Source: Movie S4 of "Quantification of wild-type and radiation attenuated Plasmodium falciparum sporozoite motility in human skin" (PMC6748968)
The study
The authors film Plasmodium falciparum sporozoites, the malaria parasite stage isolated from mosquito salivary glands, in human skin explants. They compare wild-type and radiation-attenuated parasites, using custom tracking software.

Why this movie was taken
It shows wild-type, non-irradiated sporozoites outside skin, on an uncoated glass surface in RPMI medium with 10% fetal calf serum, to set beside the skin movies. The sporozoites were released by homogenising hand-dissected Anopheles stephensi salivary glands. The line expresses GFP, but the frames are greyscale and look like transmitted light, with no fluorescence colour visible. There is one panel, without labels, clock or scale bar. The file has 201 frames of 1024 by 1024 pixels. Frame interval and pixel size are not stated for this movie; the skin movies were taken at about 1.7 s per frame with a 40x objective, which may not apply here. The paper does not identify the other particles or the large blurred dark areas.

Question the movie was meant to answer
How do wild-type sporozoites behave on uncoated glass, and do they move and, if so, in what way?

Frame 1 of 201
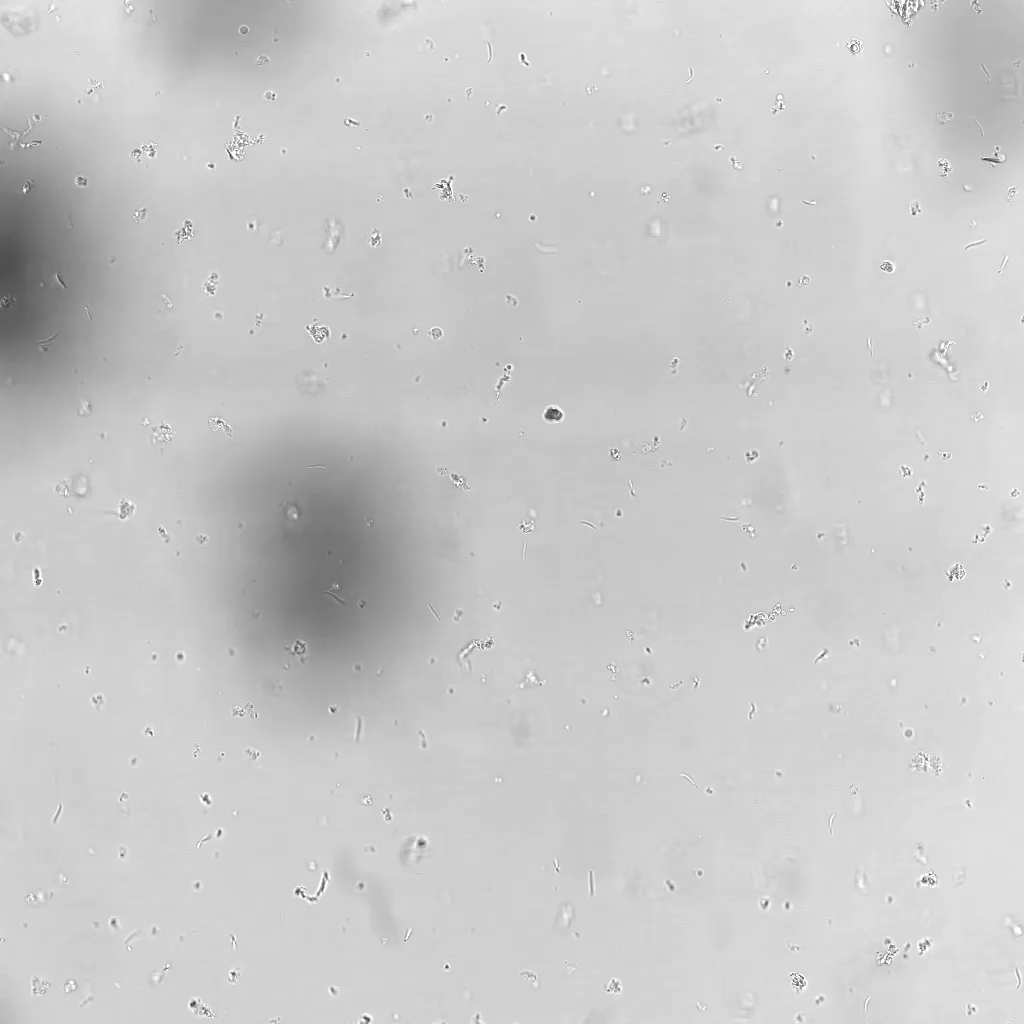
The slender, gently curved rods scattered singly through the medium are *Plasmodium falciparum* sporozoites, identifiable here by shape because transmitted light does not show their GFP. The granular clumps and round particles between them are probably mosquito salivary gland debris and cells released by homogenising.

A sporozoite has no flagellum and moves by gliding. From other work, adhesins such as TRAP are secreted at its front end, bind the substrate and are pulled rearward by actin and myosin beneath the plasma membrane, then cleaved to release the grip. Serum albumin is known to stimulate this secretion, so the fetal calf serum here probably favours motility. On flat glass, other work finds that most sporozoites circle at 1–2 µm/s, while others float, stay fixed, or wave about one attached end (PMC12884444); in skin the surrounding tissue reshapes the path. Uncoated glass therefore asks what the parasite does with a flat surface carrying no added adhesive, although serum proteins have probably adsorbed to it.

Now the sporozoites lie dispersed and in no common orientation, some bowed and others nearly straight, perhaps because they are seen edge-on. Many are in sharp focus in one plane, consistent with having settled at the glass, though adhesion is not yet shown. A single frame cannot separate gliding, waving while attached at one end, passive drift or immobility; later displacement relative to the debris will.

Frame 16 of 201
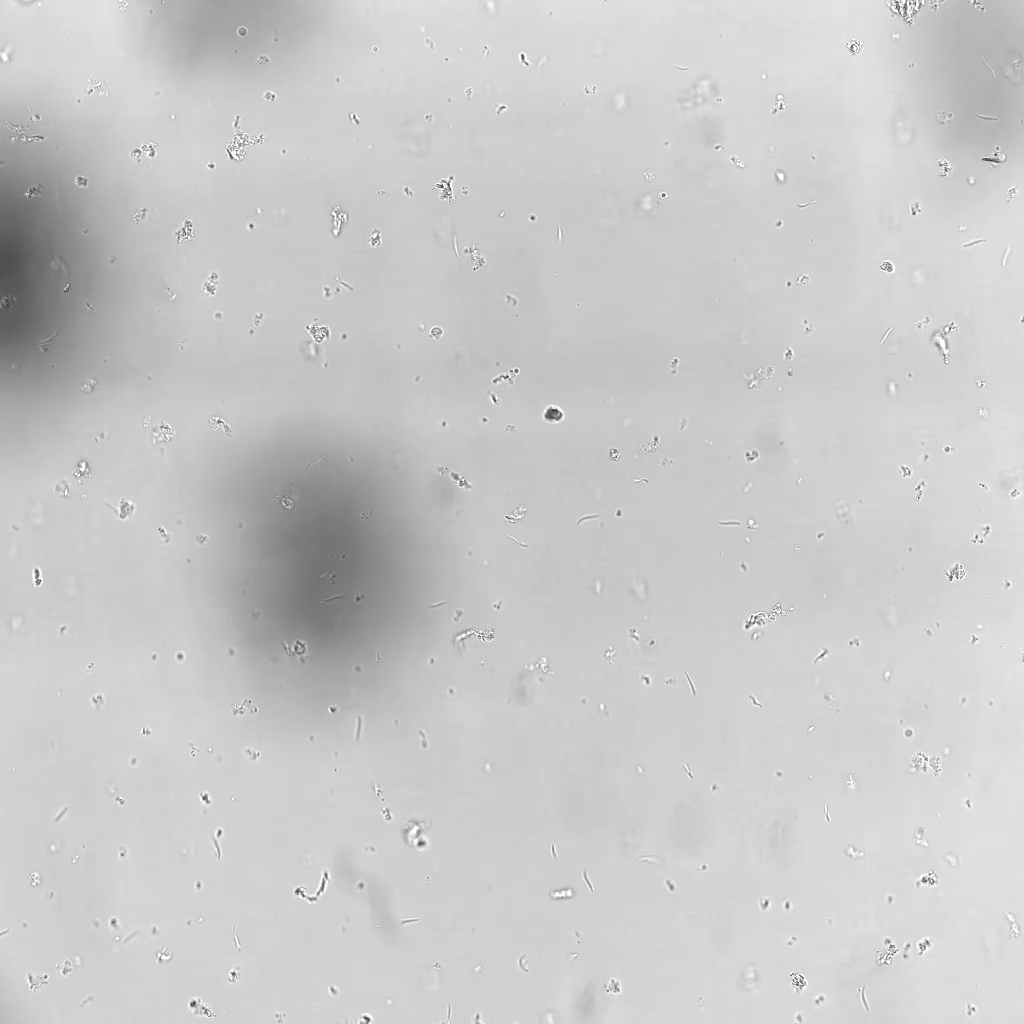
Most of the sporozoites that can be followed are turning almost in place rather than gliding across the glass. One swings from steep to nearly level beside the large blurred shadow, while others rock one way and then back, and none that can be followed traces an arc along its own length. Some rods shorten or fade and then return, so they also tilt out of the focal plane.

These loose parasites are therefore not gripping along their whole length. Productive gliding needs adhesions that form at the front, move rearward and release in turn. Most are probably just above the glass and turned by Brownian motion. A weak current already carries them: loose particles near the glass shift the same way by about a quarter of a body length, and some blurred particles farther from it by about a whole one.

One parasite below and to the left of the shadow differs. One end stays beside a fixed dark particle while its free end swings from pointing away to the left to hanging straight below. It is probably tethered there, either waving actively or being swung passively. A few rods barely change angle, such as the upright one below the shadow, and may be firmly attached but not moving. Being in focus was thus weaker evidence of settling than I suggested.

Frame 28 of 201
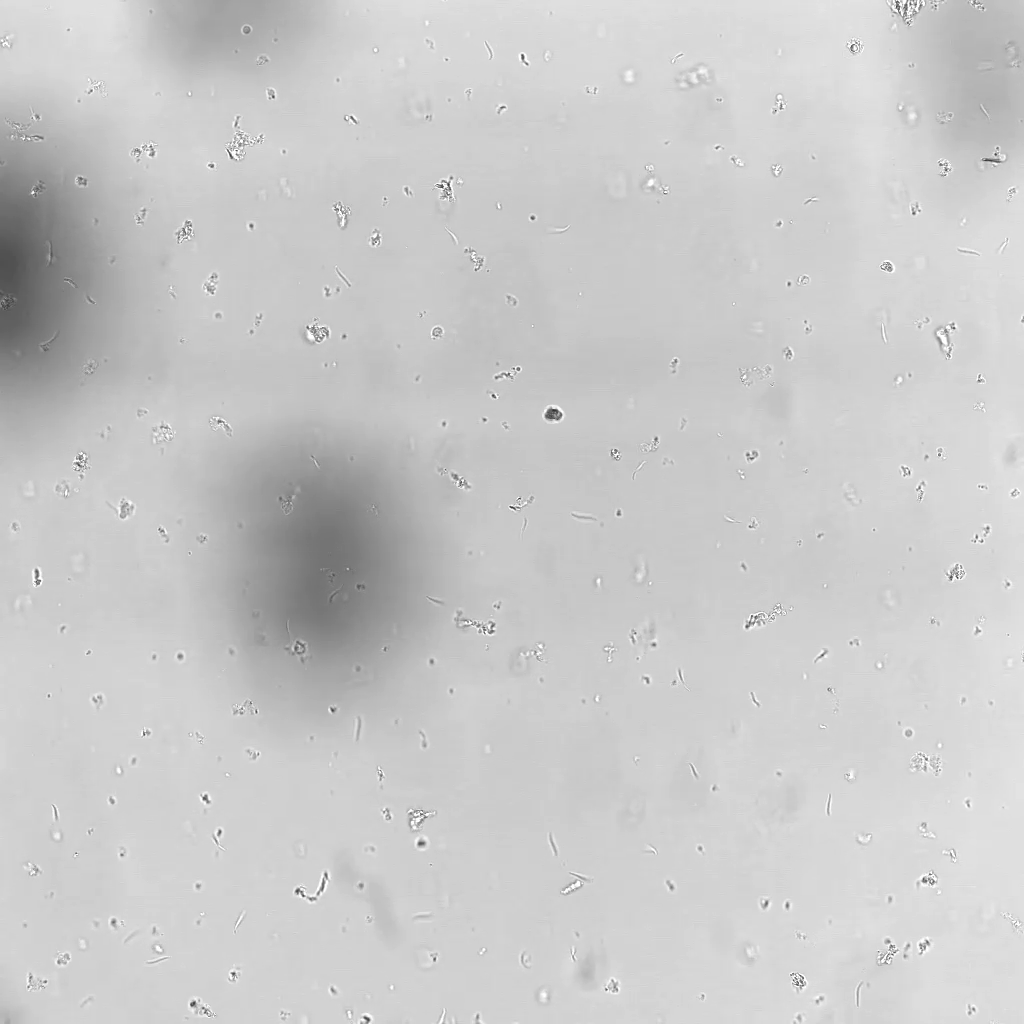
The sporozoites are still reorienting without travelling, so bare glass is not yet giving them the coordinated grip and release that gliding needs. Below the large shadow's level, one parasite swings from steep toward level and then back to steep, staying within about a body length of its neighbouring debris. Another swings to and fro beside a granular clump, perhaps tethered or merely trapped there.

A third parasite's bow changes from arched upward to nearly straight or slightly reversed, which suggests that its crescent rolls about its long axis. A parasite lying flat and stuck along its length could not easily do that. Some debris also turns or sharpens into focus while the dark cell stays put, so the stage is steady and fluid or thermal motion probably contributes, although active waving from one attachment is not excluded.

The upright parasite below the shadow remains still, strengthening the case for firm attachment without gliding. Several rods newly in focus may be settling or tilting into the plane.

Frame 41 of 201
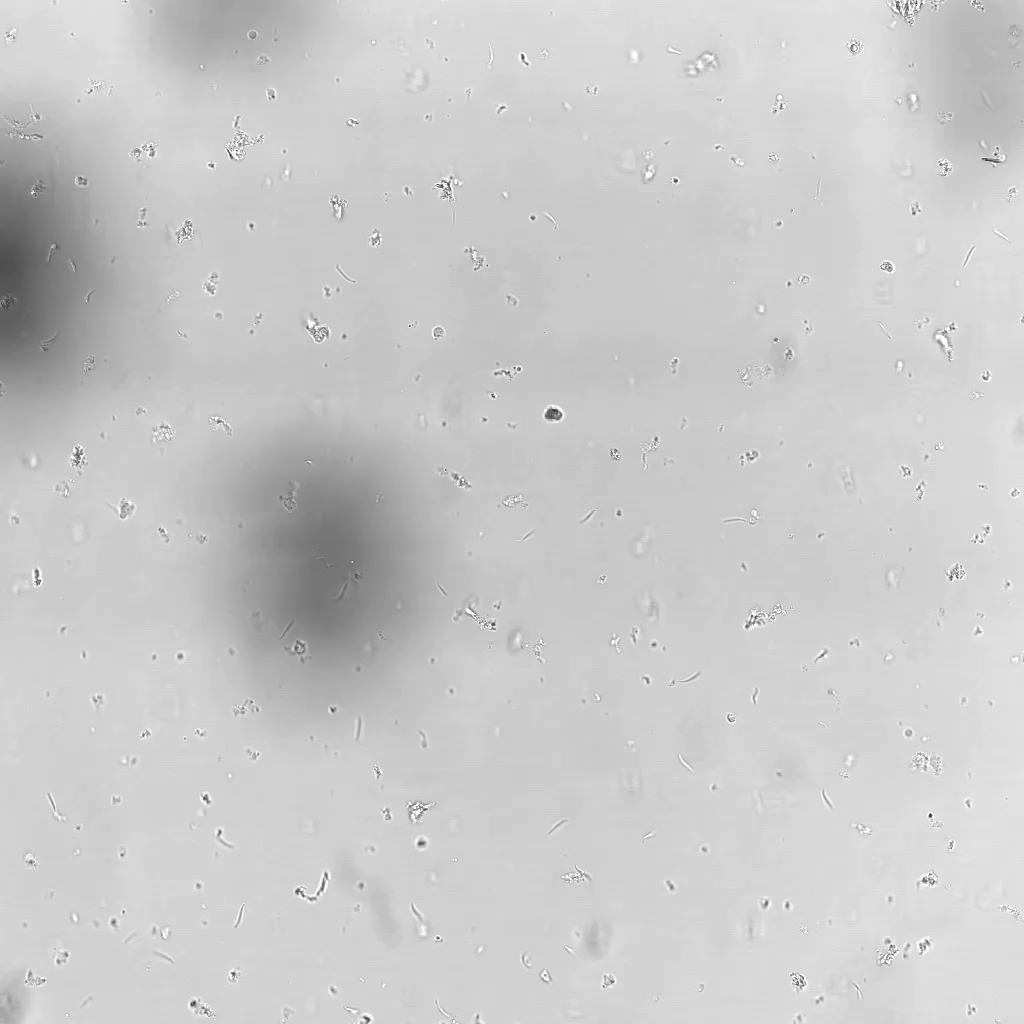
The sporozoites are still turning without advancing, and neighbours turn at different times and in different directions. A fluid current rotating them all together is therefore unlikely; each is probably driven by its own thermal motion or active bending.

Below and to the right of the granular clump beside the shadow, one parasite swings from steep to nearly level early in the interval, with one end staying close to a small particle, then largely holds that angle. This could be a tether at one end. Another, below the dark cell, rocks around level, then turns steeply near the end, its centre hardly moving. This uneven pace could suit active waving, but a slender body this size can also rotate substantially by diffusion over tens of seconds, and the unknown frame interval prevents a test.

The upright parasite below the shadow remains fixed. Firm attachment without visible propulsion again suggests that adhesion alone is not enough for gliding, whose grips must also be moved rearward and released.

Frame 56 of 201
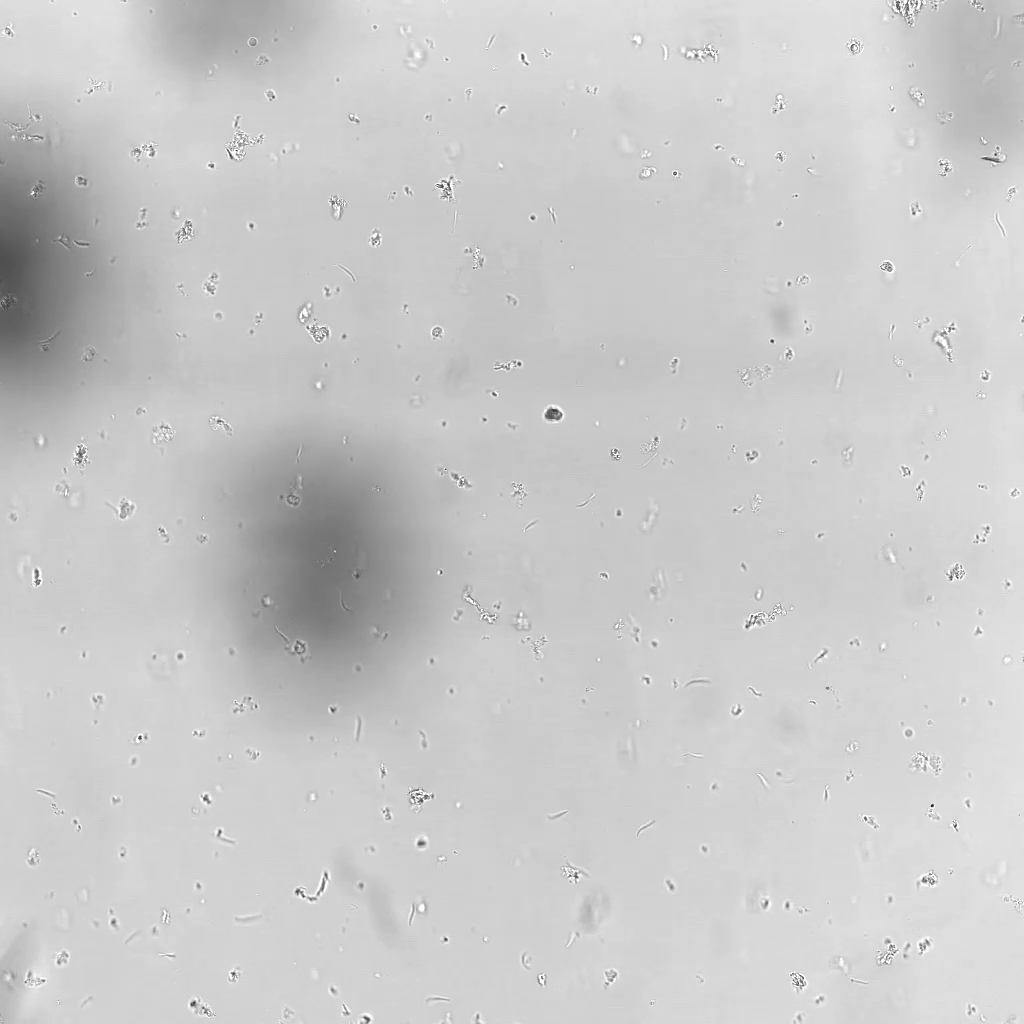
The sporozoites are still turning and rolling with no productive gliding, and this interval strengthens the case that much of the motion is passive. The clearest roll is in the parasite low and to the right of the granular clump beside the shadow: it starts bowed downward, looks nearly straight while tilted, then ends arched upward. That sequence fits a rigid crescent rolling about its long axis, which a body glued flat to glass could not do. Beneath the dark cell, another parasite swings steep, lingers, then returns partway, its centre moving only a fraction of a body length.

If the interval matches the skin movies, diffusion alone would turn a rod this long by tens of degrees while moving it only a few micrometres, so my earlier reading of stationary centres and uneven pace as hints of tethering or waving was too generous. Gliding at the 1–2 µm/s typical elsewhere would cover several body lengths.

The upright parasite below the shadow remains fixed, still probably adherent without propulsion.

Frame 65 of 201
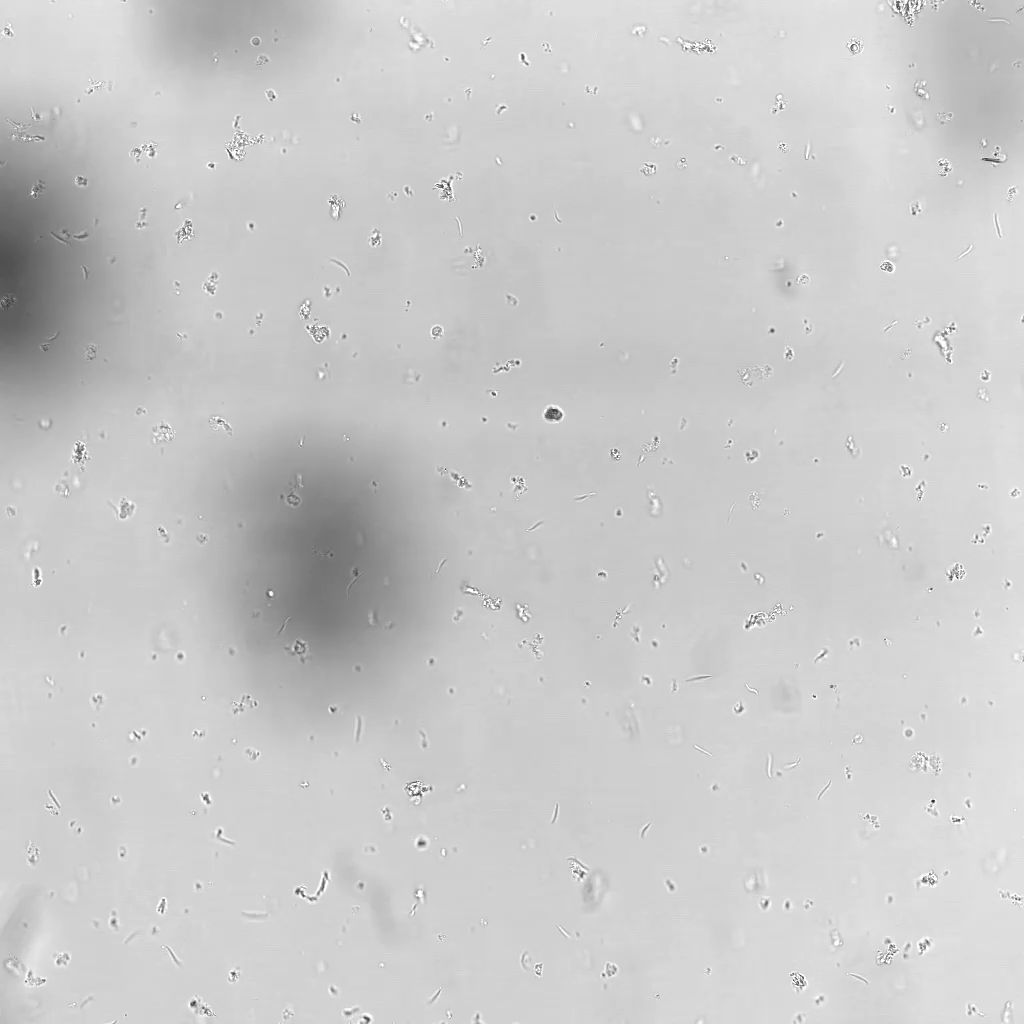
The sporozoites remain largely unanchored, still turning and rolling with no sustained travel along their own length. Below the dark cell, one parasite rocks back from tilted toward level while its close neighbour hardly turns. Farther down, another goes from shallow to steep almost on the spot. Loose debris still shifts the same way by about a fifth of a body length, so the weak current continues, but such unequal, opposing turns show that it does not rotate the parasites together. Independent thermal rotation suits them, though active flexing is not excluded. The parasite low and right of the granular clump keeps its arch for most of the interval, then looks nearly straight, so it has probably rolled edge-on again.

Beside the shadow's right edge, a sporozoite begins as a mere dot, then lengthens into a full rod within a few frames. It had been visible as a rod at the same place before shrinking to that dot, so the same parasite has stood on end and tipped back into the plane rather than newly arriving. A body able to stand upright is held by no more than one end. Once flat, it rotates only modestly and does not glide away. The upright parasite below the shadow has still not moved.

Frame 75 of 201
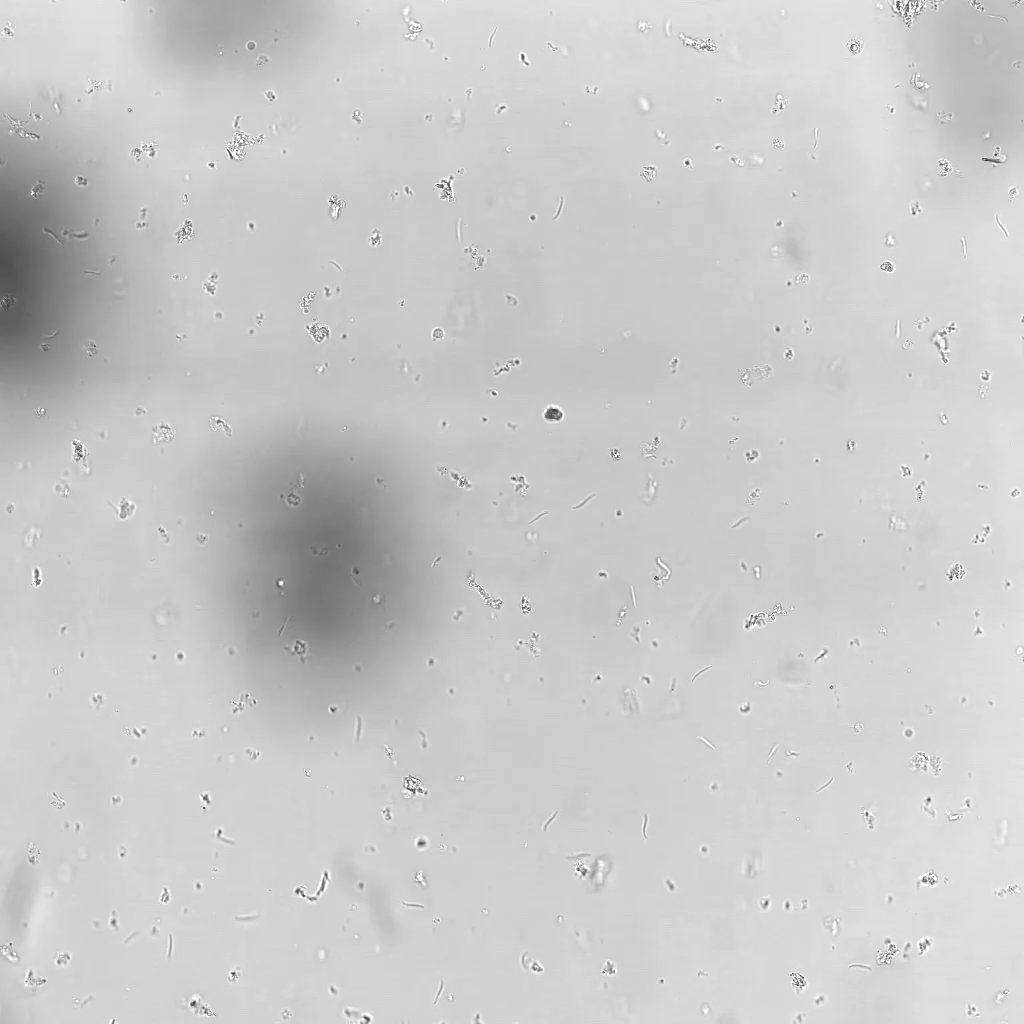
The sporozoites are still pivoting and tilting rather than gliding. The best candidate for directed motion lies to the right of the pair below the dark cell. It sharpens into focus while steep, then turns steadily one way to shallow. Circling would also turn a parasite in one direction, but would carry it along its own curve; this one's centre barely shifts during the turn. Rotation just above the glass, or around a tether, fits better.

The parasite low and right of the granular clump regains its arch, holds it, then swings steeper at the end. Repeated rolling and now tilting suggest that the same loose crescent is free about more than one axis.

Farther right, another sporozoite fades out of focus over the interval, so parasites leave the plane as well as enter it, supporting weak attachment to bare glass. The upright parasite below the shadow remains fixed.

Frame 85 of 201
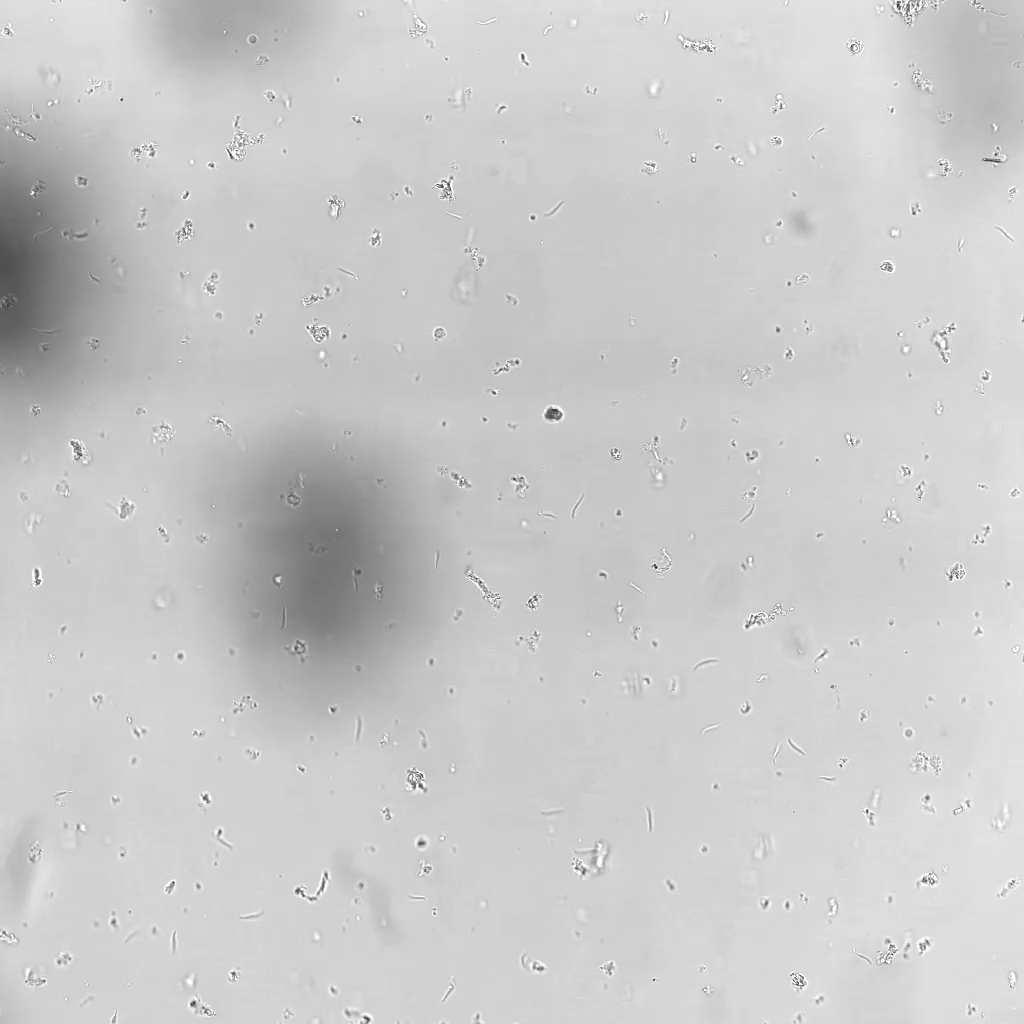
The sporozoites still lack coordinated traction: their bodies reverse direction instead of progressing. Within the large shadow, one turns almost upright, leans back, then becomes upright again, with its centre nearly stationary. Near the bottom left, another swings out of level and back. Gliding sporozoites on flat surfaces usually circle with one preferred handedness, so these reversals fit thermal rocking or loose tethering better, although slow flexing cannot be excluded.

The parasite at the shadow's right edge first looks short, then lengthens while turning upright, so its whole body has probably tilted into the focal plane. Another, toward the bottom, steepens, then levels and looks shorter, as if tilting out. Neither could tilt freely if held along its whole length.

The directed-motion candidate right of the pair below the dark cell is steep again, displaced only about half a body length, which further weakens the case for circling. The upright parasite below the shadow remains fixed while its neighbours rock, so attachment varies between individuals on the same glass.

